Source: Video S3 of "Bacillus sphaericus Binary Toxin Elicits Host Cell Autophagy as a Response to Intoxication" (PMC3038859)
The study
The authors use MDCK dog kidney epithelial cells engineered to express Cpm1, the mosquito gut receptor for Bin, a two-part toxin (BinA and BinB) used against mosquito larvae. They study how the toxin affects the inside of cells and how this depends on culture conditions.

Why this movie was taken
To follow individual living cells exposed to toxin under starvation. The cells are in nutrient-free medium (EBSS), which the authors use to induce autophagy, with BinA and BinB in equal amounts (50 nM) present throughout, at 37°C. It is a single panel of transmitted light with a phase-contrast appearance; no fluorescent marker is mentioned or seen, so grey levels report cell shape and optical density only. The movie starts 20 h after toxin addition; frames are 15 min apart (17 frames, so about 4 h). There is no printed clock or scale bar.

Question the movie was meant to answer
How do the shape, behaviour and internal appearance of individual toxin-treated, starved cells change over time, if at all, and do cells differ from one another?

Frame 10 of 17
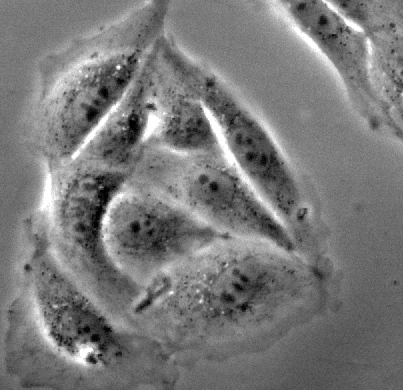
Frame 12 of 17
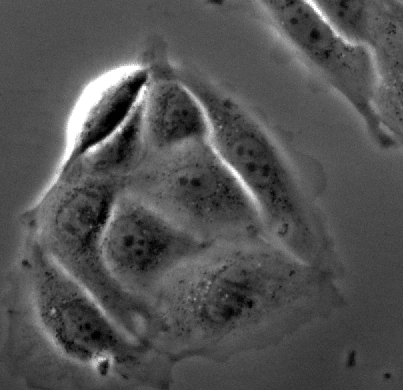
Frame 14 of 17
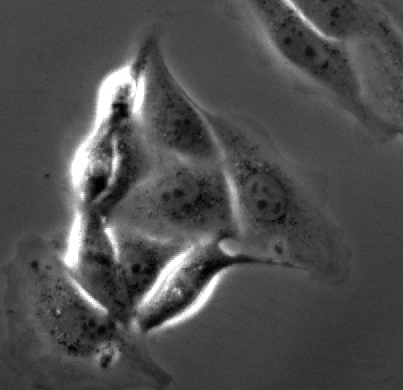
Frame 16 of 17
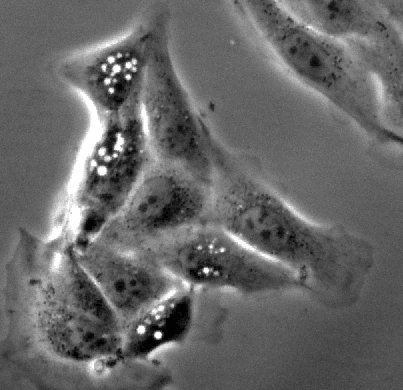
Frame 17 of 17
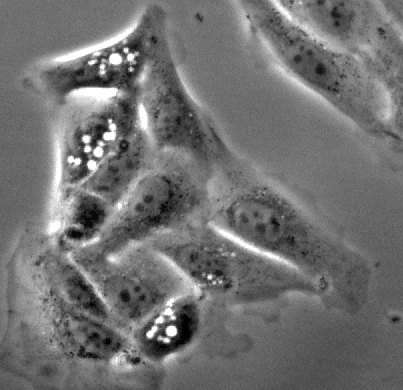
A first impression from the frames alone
Large phase-bright vacuoles appear within about 15–30 min of probable cell division, in both presumed sisters of two pairs and in no undivided neighbour. Seen: in frame 14 the upper-left cell is two-lobed and the large lower cell is a haloed spindle. Neither shows large round bright bodies, although halo could hide some. In frame 15 one upper-left cell holds about six, and by frame 16 all four cells hold clusters. The triangular, two-nucleolus, right-hand and lower-left cells stay free of large vacuoles after about 24 h in the same toxin and medium. Background knowledge: Bin is known to cause vacuolation, but the background gives no reason for it to wait for mitotic exit. Inference: the cell-cycle transition may gate it. Restarting membrane traffic or fusion after mitosis could release swelling of endosomes or autolysosomes loaded beforehand. The earlier notes record the same order in companion movies, which makes it more than a one-off, but those clips were selected.

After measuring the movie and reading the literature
Toxin vacuoles follow some cell divisions, not all
In toxin-treated, starved kidney cells, 2 of the 3 clear divisions in this clip are followed within about half an hour by large vacuoles in both daughters, which is the paper's own named result, while the third gives two daughters that stay clear for nearly three hours.

What cannot be tested comes first: there is no toxin-free starved movie, no block of mitosis and no DNA or organelle marker. The movie shows order of events, not cause.

The order is real. Of three clear divisions in this island, two are followed by large vacuoles in both daughters. The upper-left and lower cells round up and split around frames 14-15, and by frame 16 all four daughters carry 7-13 bright spots; four neighbours with no division seen have none in frame 17. Halo hides two daughters in frame 15 and gives false hits in frame 14, so onset is known to about one 15-minute frame.

This is the paper's headline. The authors name it post-mitotic vacuolation and cite this movie; Figure 4D shows these two cells, and Figures 3 and 7C show the same order elsewhere. The nearest other paper opened reports autophagy repressed in mitosis even under starvation, which fits the authors' untested mechanism.

The first reader missed the third division, in frames 3-7. Both its daughters stay free of large vacuoles to the end, nearly three hours, one beside a heavily vacuolated cell. Figure 4D starts after it. So the contrast is not divided against undivided.

The day-long companion movie in complete medium agrees. Among ten likely divisions in the crops viewed, four are followed by lasting vacuoles in both daughters, one in a single sister (five strong spots against none), and five by none or a few small spots. Three of the ten are less certain, and the sample is not exhaustive, so these are examples, not rates. One cell was followed through 43 consecutive frames without dividing while its vacuoles grew into a large ring. Two mothers, one there and one in S2, already had vacuoles before splitting.

The best reading is that division often precedes vacuolation in toxin-exposed cells, without being sufficient or required. The idea that mitotic exit gates it is therefore only partly supported. Edge position is a live rival in the main movie, where both vacuolating pairs lie at the edge and the spared pair inside; the companion movie speaks against it in a few cells.

What remains new is small: spared divisions and an unequal sister pair, which the passages and figures read do not discuss. An unbiased lineage count with and without toxin would settle whether that matters. The submitted finding is already published.

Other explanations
1. Restarted traffic or fusion at mitotic exit swells preloaded compartments (first reader's idea), about 25%, untested. For: rapid onset after cleavage. Against: two mothers show vacuoles before cleavage; 1 of 3 divisions here is spared.
2. Vacuoles form before or during mitosis and are only revealed on spreading, about 20%. For: halo hides U1 and L1 in frame 15; the two mothers above; granules in the upper mother. Against: flat frames 10-12 show only tiny granules; clusters are large by 16-17.
3. Starvation or division alone, without toxin, about 10%. For: no toxin-free movie. Against: spared division in the same field.
4. Free-edge position rather than division, about 15%. For: in the main movie both vacuolating pairs are at the edge and the spared pair is interior. Against: in S1 interior divisions vacuolate, and likely edge divisions at frames 36-38 and 70-72 give none or few small spots.
5. Focus, splice or saturation artefact, under 3%; neighbours stay sharp.
These are not mutually exclusive.

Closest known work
PMC3038859 (source; opened): same movie, same claim, plus a mechanism. What is left: spared divisions and unequal sisters, not discussed in the passages read. PMC7138195 (opened): autophagy initiation repressed in mitosis despite starvation; no toxin or vacuoles. PMC8402332 (opened): review; cites the source for pores and autophagy, passages read do not mention division. PMC11359365 (opened): Bin vacuolates Ag55 mosquito cells; no division link found. PMC8073846: search opening only. Searches 22, 31, 35 found nothing nearer.

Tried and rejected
Whole-frame top-hat detector: merged vacuoles and caught halo and debris; replaced by per-cell spot counts, which find the visible vacuoles. Pre-division granules as a predictor: weak counts overlap (spared mother 2 in frame 2; lower mother 0-4; upper mother 1-7), only three mothers, so undecided and not claimed. An exhaustive S1 division count was not attempted: crowding and resolution make lineages unsafe, so the 10 are examples.

